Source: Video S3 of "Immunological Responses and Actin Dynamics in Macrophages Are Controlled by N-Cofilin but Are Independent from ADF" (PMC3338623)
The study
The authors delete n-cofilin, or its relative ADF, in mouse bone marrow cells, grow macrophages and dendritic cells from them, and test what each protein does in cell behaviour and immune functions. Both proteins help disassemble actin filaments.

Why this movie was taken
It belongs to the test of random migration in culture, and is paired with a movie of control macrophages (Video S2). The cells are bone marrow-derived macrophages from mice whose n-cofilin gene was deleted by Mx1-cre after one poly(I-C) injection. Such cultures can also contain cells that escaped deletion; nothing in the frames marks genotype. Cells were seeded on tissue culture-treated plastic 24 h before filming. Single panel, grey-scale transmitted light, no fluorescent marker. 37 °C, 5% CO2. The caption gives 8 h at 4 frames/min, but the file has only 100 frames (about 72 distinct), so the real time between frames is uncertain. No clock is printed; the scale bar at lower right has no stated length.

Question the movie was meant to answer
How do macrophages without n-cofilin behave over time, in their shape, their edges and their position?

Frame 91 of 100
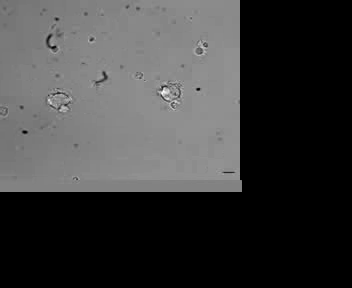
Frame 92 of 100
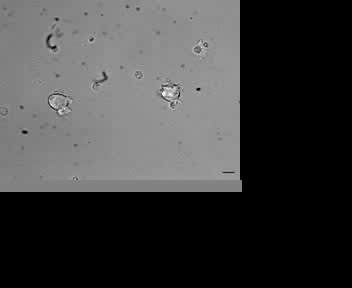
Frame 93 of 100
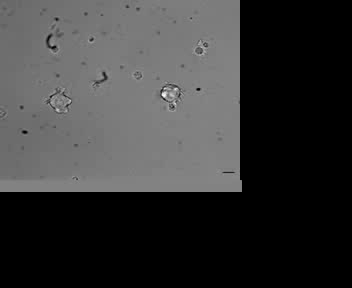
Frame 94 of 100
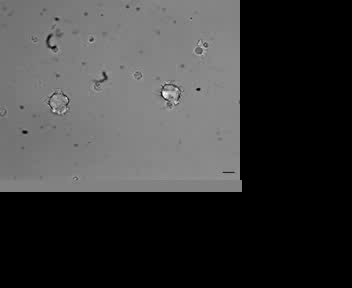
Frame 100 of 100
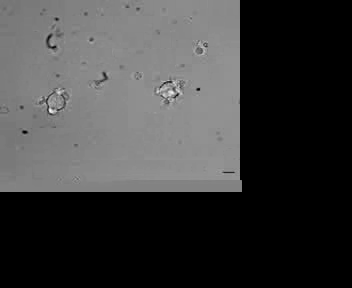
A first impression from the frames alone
An attached body shifts sideways along the cell margin, against the drift of loose debris. Seen: the body starts below and slightly right of the core's centre at frames 90-92, is near the midline at 93-94, and lies below-left at 95-100. The core and the dark speck beside the cell hardly move. Loose bodies in this field drift mainly rightward (frames 41-50 and 94-95), so simple carriage by the medium predicts the opposite direction. Established: particles bound to a cell surface can be carried by cortical actin flow. Inference: the cortex without n-cofilin may still flow around the cell, or the whole core may turn on its attachment, without drawing the particle in or moving the cell. The earlier notes asked only whether the body moved inward.

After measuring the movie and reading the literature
A speck stuck to a macrophage shifts sideways
A small body stuck to the edge of one macrophage in a cofilin-deleted culture moved left by about a third of the cell core's width, mostly in one jump, and nothing in the movie shows that flow of the cell's outer layer caused it.

What cannot be tested comes first. Showing that the actin layer under the membrane flows, or that the cell turns, would need many bound beads, an actin marker, finer time steps and known genotype. The file offers one attached body on one cell in ten distinct frames, so the mechanism is untested.

The body itself is real, and it moves. It shifts 5.7 px left between frames 90 and 100, about 30% of the roughly 19 px core. Fixed specks stay within half a pixel, and lodged debris within 1-2 px. The two loose debris tracks followed run rightward, so carriage by the general drift is unlikely, although flow beside the cell was not measured.

The body also changes side relative to the cell. By three estimates of the core, it goes from 6-20 degrees right of straight down at frames 90-93 to 9-16 degrees left at 94-96. What follows depends on the estimate: the fitted dark ring moves left and brings the angle back to zero, while the outline mask and edge midpoint leave the body 8-15 degrees left. That supports the first reader more than the ring fit alone did. It is nevertheless not a steady glide: over half the distance falls in one step, 93 to 94.

In that interval a bright process on the body's right side is at its strongest. I infer that the restless margin nudged the body, but contact is not shown, and the body creeps on slightly after the process weakens. The body also appears in the frame where focus changes, so its arrival is not securely dated.

The other attached body, on the left cell, shows no consistent shift, though its tracking is weak. The control movie has attached bodies at varying bearings, but none could be followed reliably.

The paper, with every figure and supplement opened, does not mention or plot this. It describes random protrusion and retraction, a static actin cortex and unimpaired particle uptake. The nearest known result is actin-driven bead transport on fibroblasts at about 2.8 um/min. In detached Dictyostelium, attached beads do not move even while the cortex flows, and loss of cofilin-1 slows cortical flow in melanoma cells.

So the sideways shift and change of side are seen, in 1 of 1 body trackable with confidence. Cortical flow or turning is allowed but not supported. Debris jostled by an active margin is the leading explanation at about 0.55. Interest is low.

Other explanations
The tests that would separate these (many bound beads, actin marker, finer time steps, genotype marker) cannot be run on this file.
1. Cortical actin flow, about 0.15. For: leftward shift against loose debris; angle changes side by all three core estimates. Against: mostly one step; the 1 other attached body shows no consistent shift (weak); paper calls the cortex static. Speed would be about 0.1 um/min against 2.8 um/min for fibroblast surface beads, but only if the file spans 8 h and the bar is 10 um, both assumed.
2. Whole-cell turning, about 0.10. For: swing of about 27 degrees. Against: no confirming landmark; the internal dark spot was not reliably trackable. Untested, not excluded.
3. Loosely tethered body swinging, about 0.13. For: distance from the core centre varies 10.2-13.5 px. Against: known medium drift is rightward; local flow unmeasured.
4. Replacement by another fragment, about 0.05. For: look changes at 93-94 and it appears with a focus jump. Against: updating-template correlation 0.77-0.91 between distinct frames.
Stage drift: excluded by fixed specks.

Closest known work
Nearest: PMC5299216 (opened): beads bound to 3T3 lamellipodia move rearward at 46 nm/s, equal to actin flow, and slow when turnover is blocked. Same: a surface body moved by the cell. Differs: coated bead, spread fibroblast, directed motion, measured actin. What is left as new is only one uncontrolled sighting on a rounded macrophage.
PMC3338623 (opened): same cells; random protrusion and static cortex, no particle tracking.
PMC12849310 (opened): in detached Dictyostelium the cortex flows but attached beads show no net displacement, so a surface body is an unsafe readout.
PMC8253594 (opened): inactivating cofilin-1 in confined melanoma cells cuts cortical flow about 50%.
PMC4669813 (abstract opening only): Mer mediates tethering of apoptotic cells by macrophages.

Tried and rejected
First crop used wrong coordinates. Stage drift: rejected. Focus-driven sideways shift: unlikely. My first reading that the angle largely returns was narrowed: it holds for 1 of 3 core estimates; the other two stay left. Internal dark spot as rotation marker: rejected, it jumps to the window edge. Pre-90 margin minima are not shown to be the same body. Control bodies not counted, identity uncertain. Left-cell body: no consistent shift, but weak tracking; no value at frame 94. Six literature searches found no report of this exact event.

